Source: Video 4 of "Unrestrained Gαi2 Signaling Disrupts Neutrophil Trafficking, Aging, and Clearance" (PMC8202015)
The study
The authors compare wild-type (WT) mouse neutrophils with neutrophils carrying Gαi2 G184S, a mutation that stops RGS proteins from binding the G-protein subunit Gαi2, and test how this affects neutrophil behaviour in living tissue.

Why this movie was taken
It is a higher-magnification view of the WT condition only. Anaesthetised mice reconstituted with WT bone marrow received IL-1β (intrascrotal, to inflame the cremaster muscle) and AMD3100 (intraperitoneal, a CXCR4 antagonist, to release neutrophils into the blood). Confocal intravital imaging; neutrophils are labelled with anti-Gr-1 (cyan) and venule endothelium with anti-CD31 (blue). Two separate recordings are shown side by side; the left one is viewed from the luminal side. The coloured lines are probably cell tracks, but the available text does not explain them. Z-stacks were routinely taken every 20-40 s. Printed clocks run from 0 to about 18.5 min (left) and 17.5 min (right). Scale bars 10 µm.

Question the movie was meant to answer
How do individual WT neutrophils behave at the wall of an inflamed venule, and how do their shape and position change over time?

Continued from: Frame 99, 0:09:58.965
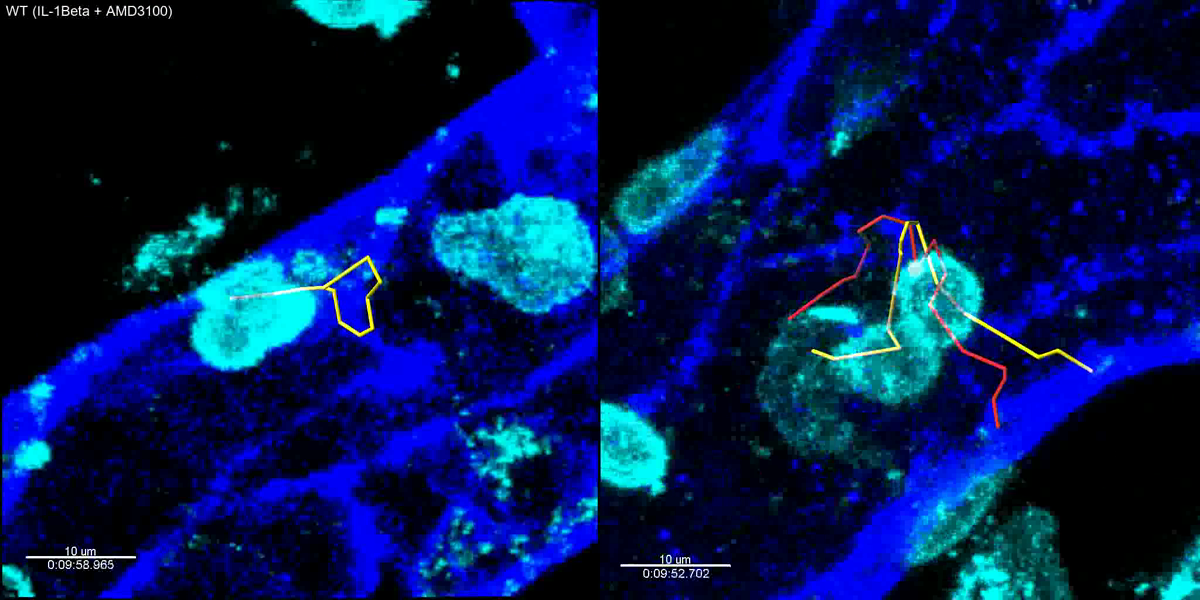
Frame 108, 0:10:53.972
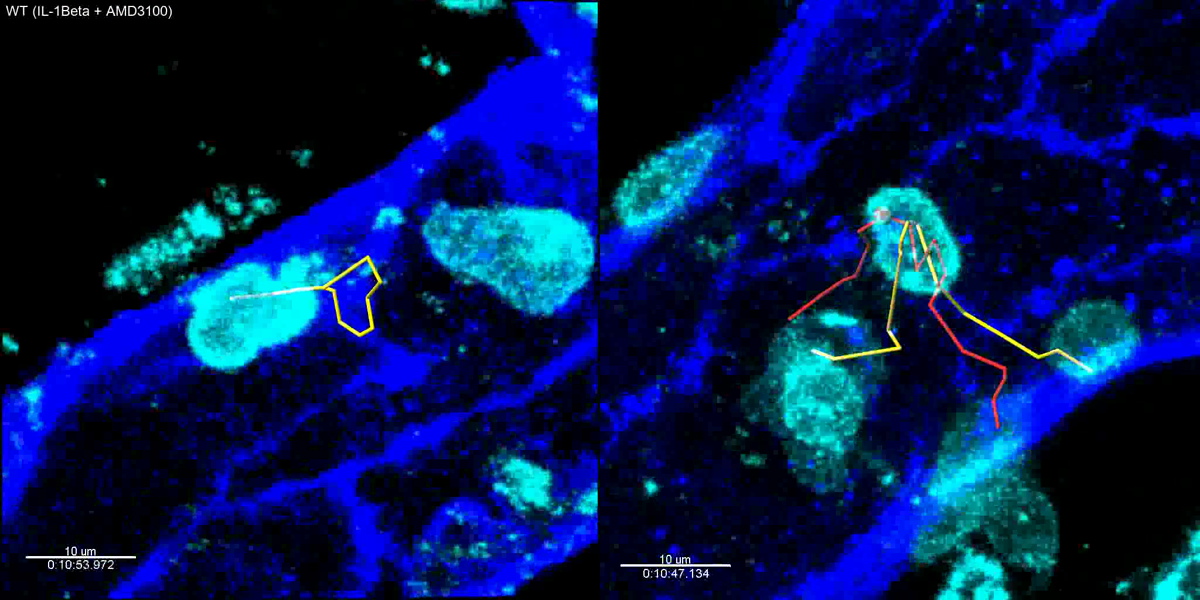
In the right recording, the paired lobes part into two intact neutrophils, confirming two cells in contact rather than one squeezing through a waist. They separate within one stack and then take different routes: the marked cell lengthens to about 10 µm and crawls some 5 µm past where the tracks meet, so that site is a turning point, not yet an exit. Its partner rounds up, then moves about 6 µm across the dim, capped cell. The overlap could mean they lie at different depths, but it does not show which is beneath the endothelium. The Gr-1 cap stays put while the dim body remodels, so one end of that cell remains anchored.

At the far wall, a dim neutrophil appears and contracts from a stretched form to about 8 µm across. Nearby, Gr-1 signal spans both sides of the CD31 band, possibly one cell crossing or several overlapping.

On the left, the lobed and tracked cells taper but remain anchored, while Gr-1 fragments outside the wall form a longer streak, debris or a flattened neutrophil. The tracked cell now presses so far into the CD31 band that only a thin line remains on its outer side.

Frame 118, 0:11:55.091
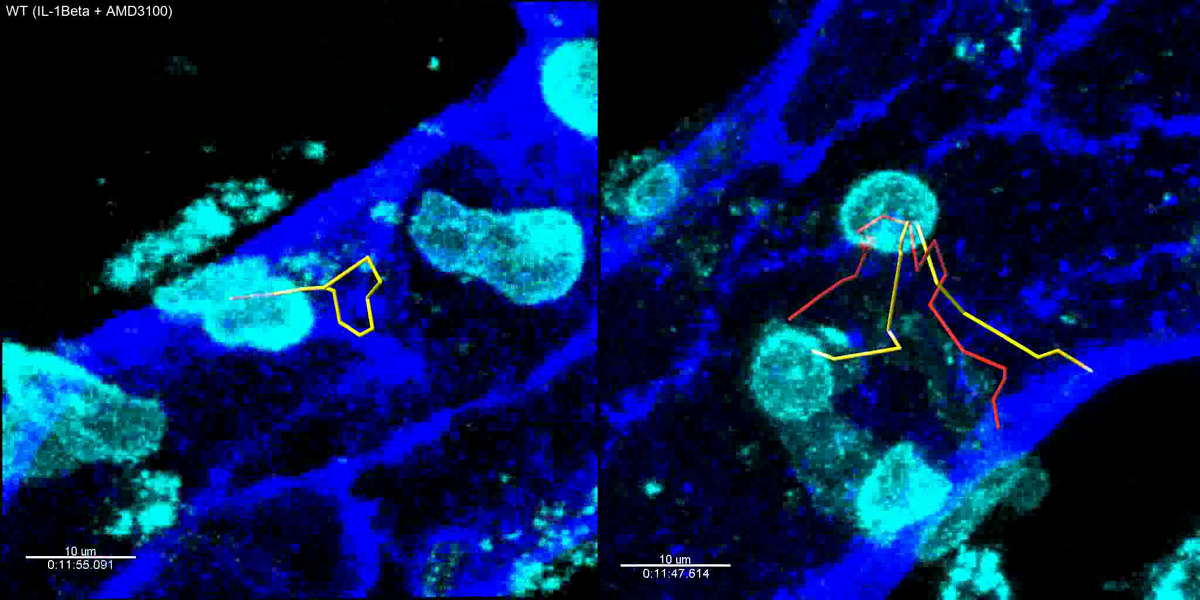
On the left, the tracked neutrophil is now passing the endothelial layer after minutes of anchored reshaping. A thin CD31 line that ran along its outer side fades between 11:00 and 11:31, and by 11:55 CD31 instead lines part of its blood-facing side. The cell divides into a bright rounded part about 10 µm wide and a lobe reaching 3-4 µm farther along the wall, probably the front sliding under the endothelium; very bright Gr-1 could hide some CD31. Farther along that wall, Gr-1 signal first appears outside, then straddles the band, and a dim rounded body extends about 7 µm inward. Overlapping cells or crawling beneath the endothelium are both possible; inward re-entry is not established.

On the right, the marked neutrophil bends, stretches, then rounds to about 9 µm, still near its turning point. The partner likewise elongates, then rounds up. The dim neutrophil beneath or beside it now reaches toward the far wall while the Gr-1 cap stays behind, so the cap could be a retained rear or shed membrane. At that wall, a bright body separates inward from dim outer signal, favouring two cells over one crossing.

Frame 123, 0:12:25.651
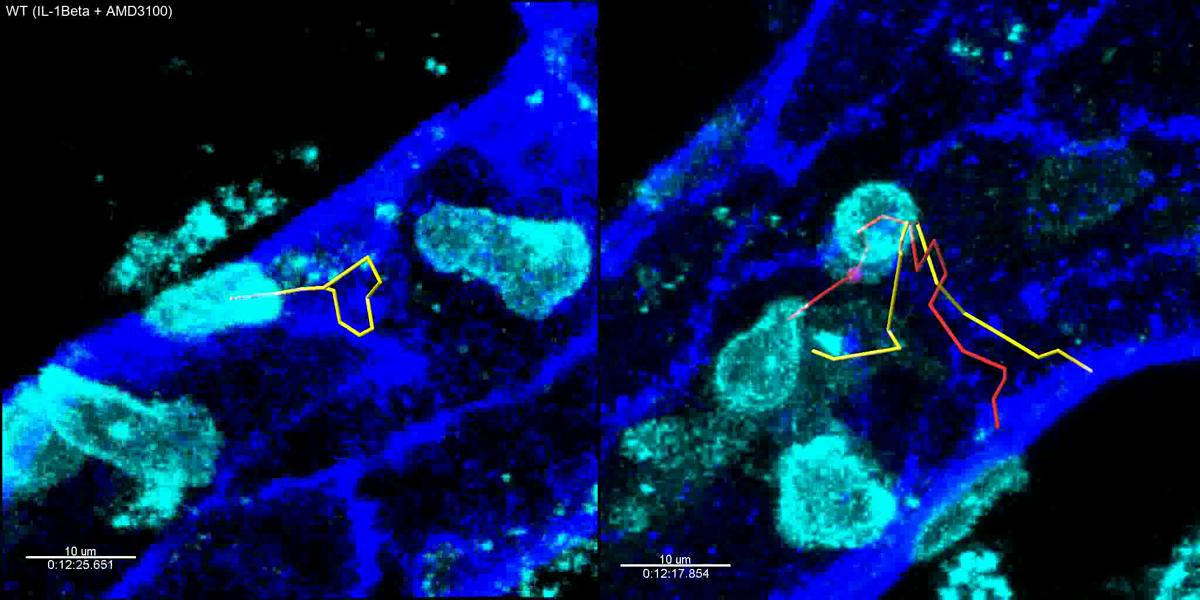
In the right recording, the marked neutrophil may now be starting to cross at its turning point. Its bright part shrinks from about 9 to 7-8 µm while a dim fringe some 3 µm wide appears over the adjacent CD31 junction, and the marker moves onto it. The first probable crossing began with the same pairing, but one stack without depth cannot exclude a surface lamella. Its partner shifts about 3 µm away and becomes teardrop-shaped; the narrow end trails, so it is probably a uropod. The Gr-1 cap again stays put while dim signal spreads sideways, from the same cell or another beneath it. The bright far-wall neutrophil crawls about 6 µm inward and spreads, while the dim one outside becomes a spindle along the wall, confirming two cells.

On the left, the tracked neutrophil draws its rounded body into the advancing lobe, becoming a uniformly bright, 12 µm oval within the wall. CD31 now lines the whole of its blood-facing side and little of its outer side, the reverse of a few minutes earlier, so it has most likely finished passing the endothelium and lies beneath it. A round neutrophil at the field edge vanishes, probably released or moved out.

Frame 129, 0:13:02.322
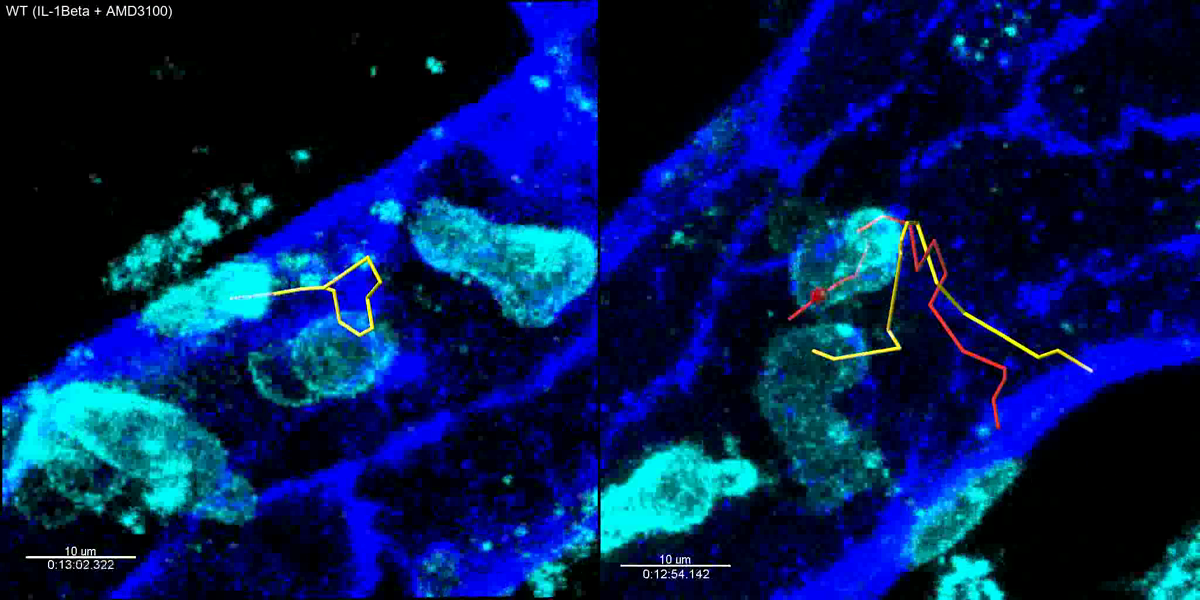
In the right recording, the marked neutrophil now repeats the hourglass transfer, strengthening the case that it is crossing. Over two successive stacks, its dim fringe grows into a lobe about 8 µm across over the CD31 junction, while its bright part shrinks to a crescent and the marker moves some 4 µm with the lobe. Actin probably drives the front beneath the endothelium while the rear lags, although depth remains unseen. The older dim neutrophil is now a curved body about 16 µm long, and its Gr-1 cap dwindles to a spot, which fits a late-released rear or shed membrane. The teardrop partner disappears within one stack, probably released into flow. The bright far-wall neutrophil stretches, then crawls about 10 µm away with a narrow trailing knob, probably its uropod.

On the left, the tracked neutrophil stays between the CD31 layer and the tissue, dimmer at its front and bright at its rear. It has passed the endothelium but not left the vessel, probably held by basement membrane and pericytes, which are unlabelled. A rimmed cell or pair appears in the venule, probably newly captured, and the lower marginal neutrophil extends inward.

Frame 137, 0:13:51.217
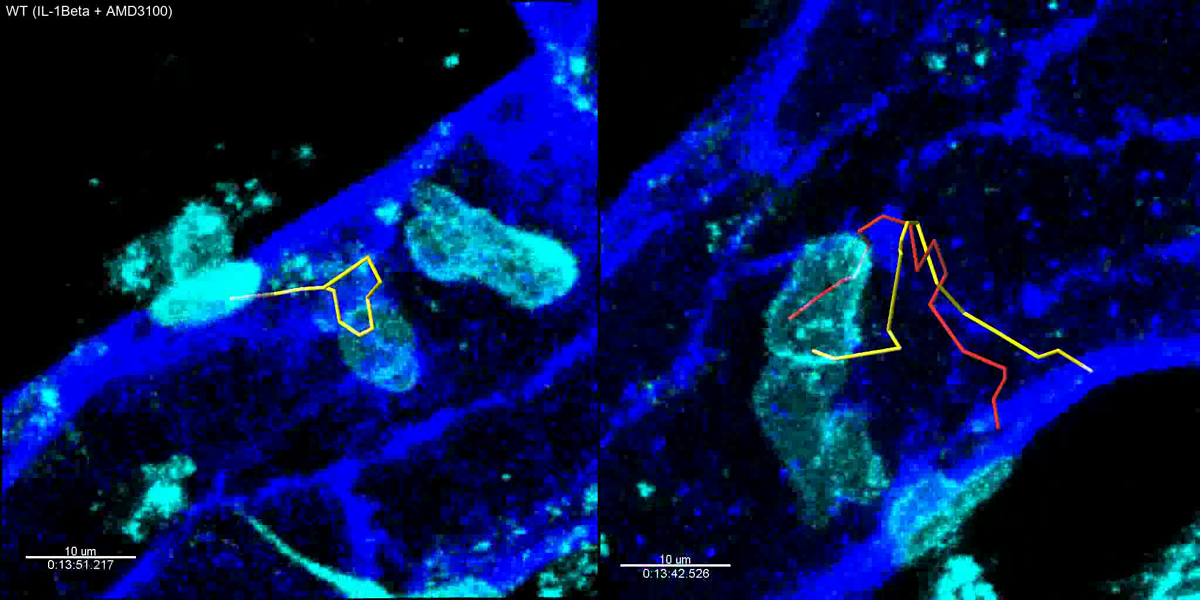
In the right recording, the marked neutrophil has now probably finished crossing. Its bright crescent shrinks to a small spot at the junction and then disappears, while the dim lobe fills out into one oval about 12 µm long pressed against the older dim cell. The whole body has now followed its front, the same order as the first transfer, and its tracking marker has gone. As the rear leaves, a dense CD31 patch of about 3 µm² appears at that junction, brighter there than before the cell arrived. Endothelial membrane closing or gathering behind it would explain this. Both cells probably lie beneath the endothelium, though depth is unresolved. The bright crawler leaves the field, shedding small Gr-1 fragments. At the far wall, dim Gr-1 signal spreads onto the CD31 band beside the spindle cell.

On the left, a lobe about 6 µm across appears outside the venule, joined to the tracked neutrophil that already lies under the CD31 layer. It is now probably breaching the outer wall, a separate step from passing the endothelium (PMC6456621), although the Gr-1 streak already there could have reshaped. The lower marginal neutrophil stretches to about 24 µm, then vanishes, leaving fragments and a thin strand, probably a membrane tether drawn out by flow. Rounded cells come and go, so capture remains mostly transient.

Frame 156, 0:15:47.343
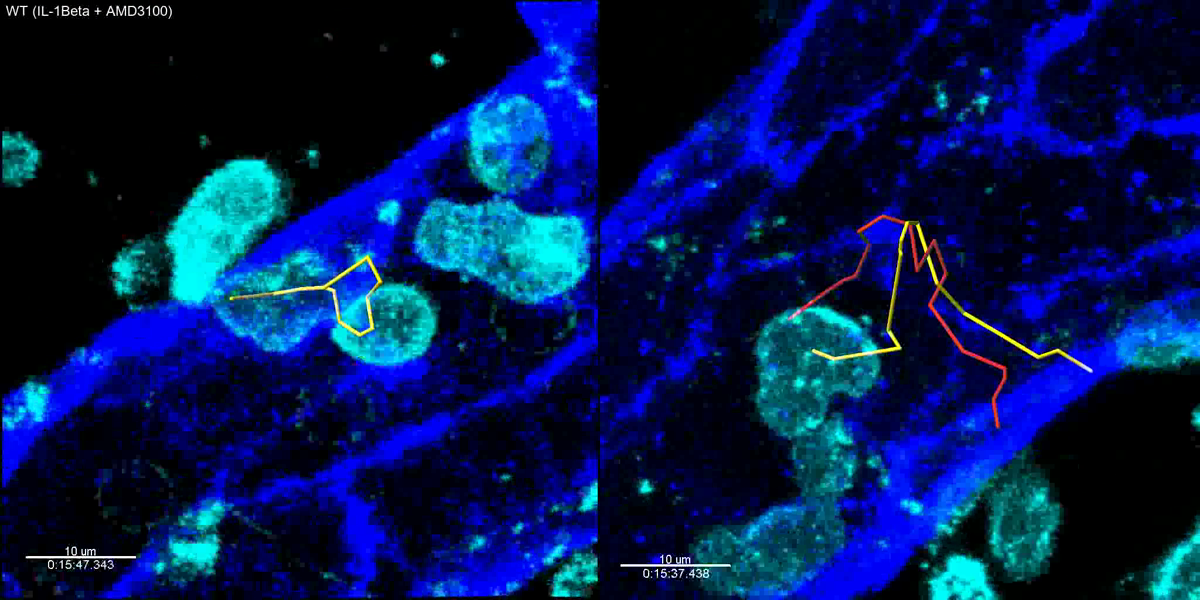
On the left, the tracked neutrophil is now emptying itself through the outer venule wall. Its bright oval, about 10 µm long, shortens to a 6 µm foot in one stack, then narrows to about 4 µm as the outside lobe grows into a body some 14 µm long. The foot stays in a notch on the outer face of the CD31 band while CD31 is continuous behind it, so the barrier it squeezes through is probably basement membrane and pericytes. Actin probably drives the front outward while the still-adherent rear follows, and Gr-1 stays bright throughout. A dim neutrophil spreads along the wall toward the same spot, possibly following, and a round neutrophil settles behind it. A rimmed cell disappears and the thin strand dwindles to a faint thread, probably carried off by flow. Outside, another neutrophil begins to enter the field from deeper in the tissue.

On the right, the dense CD31 patch peaks soon after the second crossing and then persists. The two dim neutrophils move about 7 µm from that junction, with the older one narrowing toward a new rounded lower body that may be its front or a third cell. At the far wall, the spindle cell draws out into tissue as a separate oval and its Gr-1 signal clears from the band, consistent with a completed exit.

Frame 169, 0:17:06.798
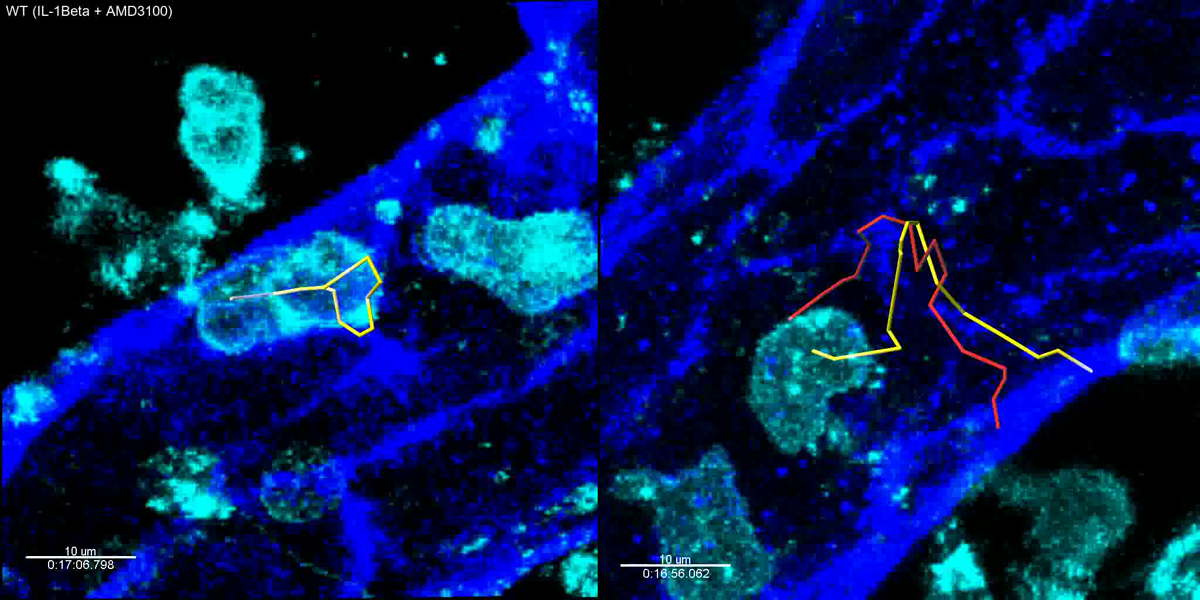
On the left, the tracked neutrophil has most likely completed its exit. Its foot in the wall thins from about 4 to 1-2 µm while the outer body bends along the vessel. Within one stack the rear then lets go, and the cell moves about 8 µm into tissue with its narrow end toward the wall, leaving a bright Gr-1-positive remnant and stalk at the exit site. Actomyosin contraction probably tore the adherent uropod free, so release is abrupt after a slow stretch. Meanwhile a second extravascular neutrophil crawls in along the outside, reaching about 12 µm long by 16:42. One stack later its oval is gone, and a bright knob with a dim, speckled sheet stretches toward the exit site, so some Gr-1 there probably belongs to that cell. Just inside, the round neutrophil merges in outline with the dim one, probably two cells queuing; CD31 still runs along their outer side, so neither has crossed. Another round cell upstream or downstream dwindles over about a minute, either leaving the imaged depth or detaching.

On the right, the narrow stalk withdraws from the upper dim neutrophil into the lower body, which then moves off. That favours the lower body being the older neutrophil's front and the stalk its trailing part. The exited spindle cell lengthens, then bends and broadens, now crawling in tissue.

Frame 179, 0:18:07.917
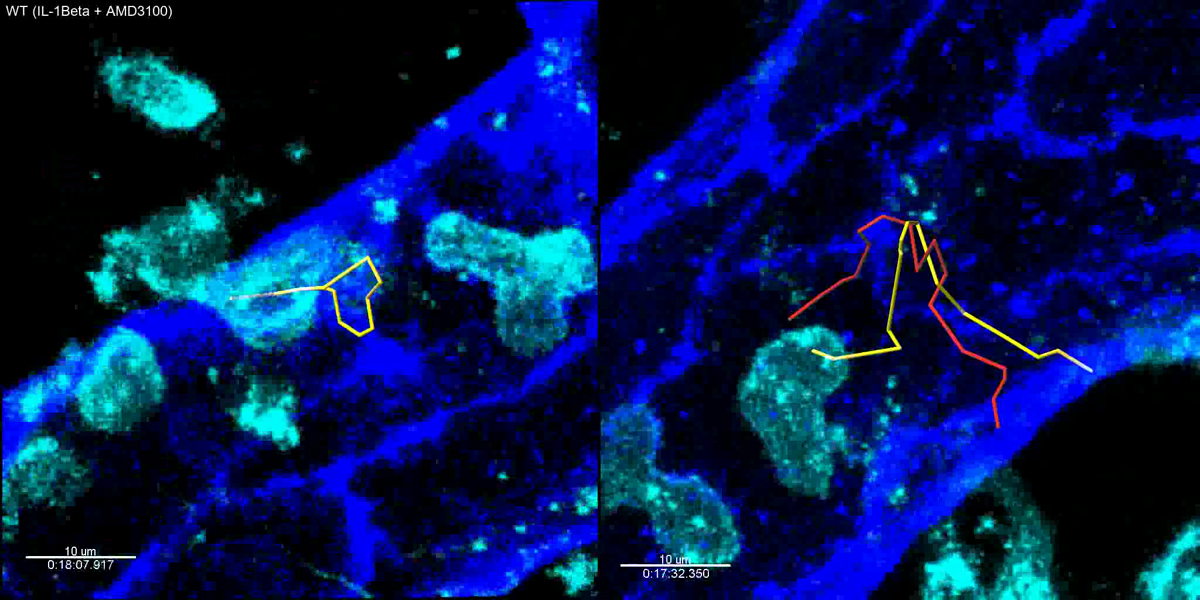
A second neutrophil may be starting to cross where the tracked one left. On the left, the round cell loses its separate outline, and the two queued cells shorten from about 17 to 14 µm. Their tapered end reaches the exit site, where CD31 has thinned on its outer side, though CD31 still covers the rest of it. Outside, scattered Gr-1 signal fills in over two stacks to a dim body about 12 µm wide that touches the inner signal. It could be a front fed by the inner cell, but the extravascular neutrophil that crawled up to this spot is an equally good source. In other work, several neutrophils can leave through one exit site within minutes (PMC6456621), so reuse is plausible; a loosened junction or local chemokine is a guess.

The exited neutrophil broadens, then elongates and crawls about 7 µm deeper, its bright end toward the vessel, probably a uropod. Another adherent cell pushes out a side lobe, and new round cells appear along the margin, so recruitment continues.

On the right, before that recording ends at 17:32, the upper dim neutrophil elongates, the lower body narrows at a waist, perhaps squeezing or two cells touching, and the exited spindle cell curves back along the outer wall.

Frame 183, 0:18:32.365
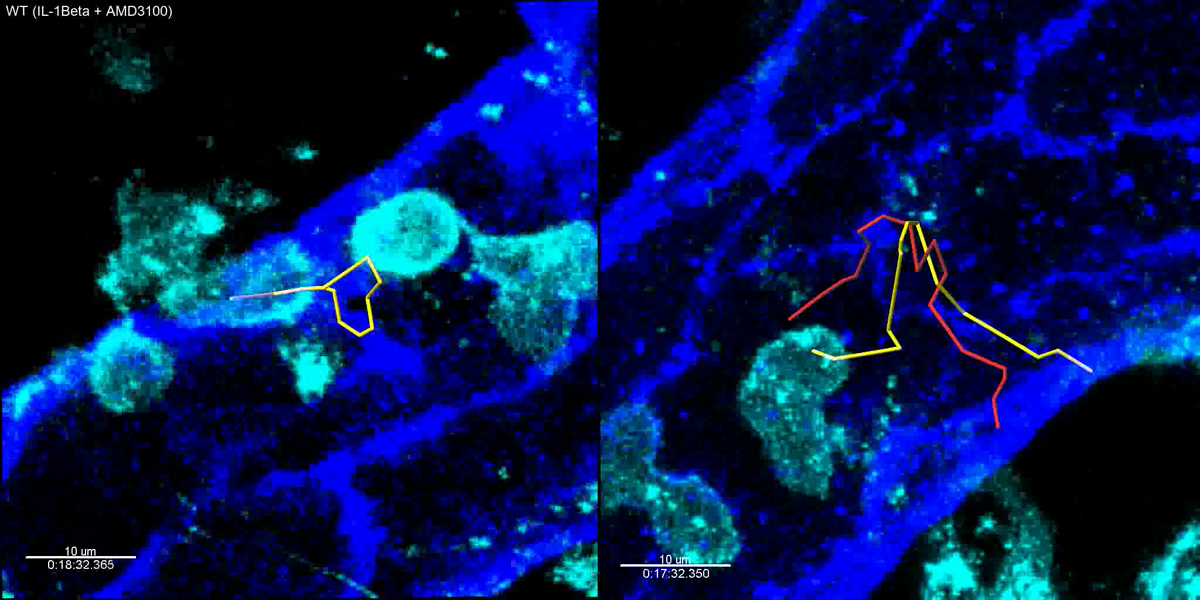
On the left, a second neutrophil is probably passing the endothelium at the first one's exit site. In a single new stack its inner part flattens against the wall, from about 10 to 8 µm deep, and CD31 now lines most of its blood-facing side, whereas much of its outer side has lost it. That is the same switch the first cell showed, though here it is incomplete. The dim body outside extends farther along and away from the vessel and still touches the inner one. It may be this cell's front or the extravascular neutrophil that arrived earlier, so a completed exit is not shown.

The exited neutrophil leaves only a dim patch about 4 µm deeper in tissue, so it has probably crawled out of the imaged depth. A bright, round cell about 10 µm wide appears beside the lobed cell, whose side lobe is gone except for a thin point touching it. It is either a new capture or one of two overlapping cells separating. Another round marginal cell vanishes, so attachment remains reversible while crossing proceeds. The right recording has ended.

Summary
Inflamed endothelium captures neutrophils, which spread, probe, crawl and, in some cases, squeeze into tissue. In other work, selectins and β2 integrins hold them while chemokine-Gαi2 signalling, braked by RGS proteins, steers actin; none of this is labelled here. From 0 to 5 min, neutrophils crawled, changed shape or attached briefly, while an extravascular cell moved away from the left wall. On the right, a bright neutrophil passed volume into a dim lobe from about 4:44 and its rear had left the junction by 7:21, probably crossing, although overlapping cells obscured this. A dim cell moved across the far CD31 band to its tissue side between about 5:40 and 7:20. Two more neutrophils reached the first junction near 10:00 and separated by 10:54; the marked one probably crossed there between 12:00 and 13:51, and a dense CD31 patch formed behind it. On the left, an anchored neutrophil reshaped for minutes, passed the CD31 layer between 11:00 and 12:26, extended a lobe outside by 13:51, narrowed to a foot and released its rear by 17:07. A second was probably passing CD31 there by 18:32, unfinished at the end. Other cells repeatedly detached.

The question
The movie answers this partly. WT neutrophils do not follow one fixed sequence: they arrest, spread, stretch, round up, turn and sometimes leave the wall before crossing. Crossing cells put a front through first, shrink behind it and release the rear last. The left exit is clearest, because the band is edge-on: CD31 lies outside the cell at 8:09 and on its blood side from 12:26, so about 90 s of endothelial passage was followed by nearly 5 min in the rest of the wall. That fits a two-layer barrier, with basement membrane and pericytes after the endothelium (PMC6456621), though these are unlabelled. On the right, 12:00-13:51 shows a similar transfer, but depth is unresolved. Gaps between stacks and overlaps make some identities uncertain. Without the mutant, the movie cannot show what the RGS-Gαi2 interaction contributes.

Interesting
1. Neutrophils reused crossing areas: two probable crossings at one right-hand junction, and a second cell entering the wall at the left exit site. Local chemokine, loosened junctions or pericyte gaps could favour them, and shared exit sites are known from other work (PMC6456621). Confidence is moderate, since few tracks are shown and they may have been selected. Mapping all crossings against chance, with pericyte and chemokine labels, would test this.

2. Gr-1 looks dimmer in parts that have probably crossed on the right, yet the left cell stayed almost as bright beneath CD31 and in tissue. Membrane spreading, optical depth, antibody access or differences between cells could explain this, so dimness alone does not prove crossing. A cytosolic reporter such as LysM-GFP beside Gr-1, with orthogonal views, would separate these.

3. The right junction gained CD31 as the second neutrophil's rear left, about 3 µm² against at most 2 before, and kept it for minutes. Junction closure, gathered endothelial membrane or a fold are possible. The gain is clear, its cause uncertain, and the left site showed no such patch. A membrane dye with VE-cadherin label would help.

4. A Gr-1-positive remnant stays where the left rear released at 17:07. Adhesive uropods may tear off membrane, as reported elsewhere (PMC6456621), but another extravascular neutrophil reached this spot at the same time and an older Gr-1 patch lay nearby. Deposition is plausible, guidance of followers speculative. A membrane reporter and LFA-1/Mac-1 blockade would test both.

